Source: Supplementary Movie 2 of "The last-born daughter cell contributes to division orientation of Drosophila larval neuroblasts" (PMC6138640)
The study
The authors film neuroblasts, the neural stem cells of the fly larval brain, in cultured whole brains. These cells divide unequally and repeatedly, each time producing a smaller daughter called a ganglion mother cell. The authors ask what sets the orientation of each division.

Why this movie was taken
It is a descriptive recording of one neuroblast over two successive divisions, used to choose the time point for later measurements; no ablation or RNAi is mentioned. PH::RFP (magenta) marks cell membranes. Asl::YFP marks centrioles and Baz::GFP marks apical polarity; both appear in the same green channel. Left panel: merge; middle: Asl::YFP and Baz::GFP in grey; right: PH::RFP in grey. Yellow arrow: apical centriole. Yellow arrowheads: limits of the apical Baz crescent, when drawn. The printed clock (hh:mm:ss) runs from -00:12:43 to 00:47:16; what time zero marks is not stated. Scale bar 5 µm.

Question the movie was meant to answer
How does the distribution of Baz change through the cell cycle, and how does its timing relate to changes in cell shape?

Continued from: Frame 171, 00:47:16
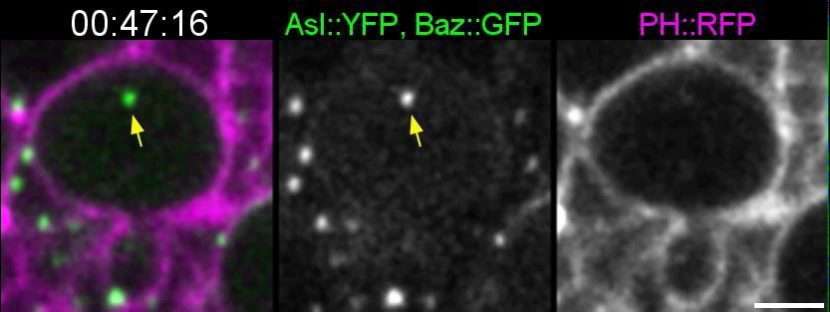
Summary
This neuroblast completes one unequal division, passes through interphase, then rebuilds its polarity along nearly the same axis and divides again. At -00:12:43 it is round, with a sharp apical Baz crescent and no dark nucleus, very probably in metaphase. It elongates, becomes pear-shaped by -00:11:56, shows an open basal neck at -00:11:32 and is closed by -00:11:08, while Baz spreads down the flanks and fades to near cytoplasmic level by -00:08:21.

A dark, presumed nucleus then re-forms and the cell becomes faceted by its neighbours. Two apical centrioles resolve by -00:02:00 and part. One stays beneath the apical cortex; the other probably moves basally, though its path is broken. Membrane extensions grow into the basal side, probably at the interface with the last-born daughter, and flatten from about 00:24.

The cell loses its facets gradually from about 00:18. A weak Baz arc returns around the retained centriole at about 00:28-00:31. The cell is round by 00:36:57, Baz is strong by 00:39:20 as the nucleus opens, and the crescent compacts to 00:41:42. Centrioles align with it, the cell elongates by 00:44:53 and furrows by 00:45:41. Baz spreads and fades through 00:47:16, when a small basal ganglion mother cell is nearly separated. In neuroblasts generally, this polarity directs fate determinants into that daughter.

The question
The movie answers this well for the order of events in one cell. Baz forms a strong crescent in mitosis (-00:12:43; 00:39:20-00:44:53), spreads and is lost over about two minutes during anaphase and cytokinesis in both divisions (-00:12:20 to -00:10:20; 00:44:53-00:46:53), and is undetectable at the neuroblast's apical cortex for about 35 minutes of interphase (for example, 00:10:43).

Baz return and rounding overlap. The outline starts to smooth at about 00:18 with no crescent, and the first weak Baz line appears at 00:27:48-00:29:23, when the cell is already rounder. It stays patchy while the last apical corner persists to about 00:36; strong accumulation follows once the cell is round (00:36:57-00:39:20). Weak recruitment therefore comes during rounding, and the mature crescent after it. Part of the early smoothing comes from flattening of the basal extensions and from pressure by neighbours, so the start of rounding is less certain than its end. A single focal plane, a faint signal and no nuclear marker limit exact timing and cell-cycle staging.

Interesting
The retained centriole stays apical through the long period without a Baz crescent, and the new arc forms around it. Something other than cortical Baz may anchor it, probably its microtubules, and it may carry polarity memory. I am confident of the position, not of causation. Ablating it, or briefly depolymerising microtubules in interphase, would test whether the crescent shifts.

In both divisions Baz first spreads along the cortex and its total then falls by more than half within about two minutes, more than stretching can explain. In other neuroblasts the Par cap disassembles by actin-dependent spreading toward the furrow, then dissipates (PMC6524966). I am fairly sure of the loss, less so of release over degradation; focus could contribute. Volumetric imaging of total cortical Baz against PH::RFP, with actin disrupted in metaphase, would separate these.

The second crescent forms on nearly the same side as the first, and each daughter buds opposite. Besides the centriole, the last-born daughter could hold this axis: membrane extensions reach into the neuroblast at what is probably their shared interface for most of interphase, and flatten as the cell rounds. This is a guess, since that daughter was not followed continuously. Tracking it in 3D, then ablating it or preventing the extensions, would test whether the next axis shifts.

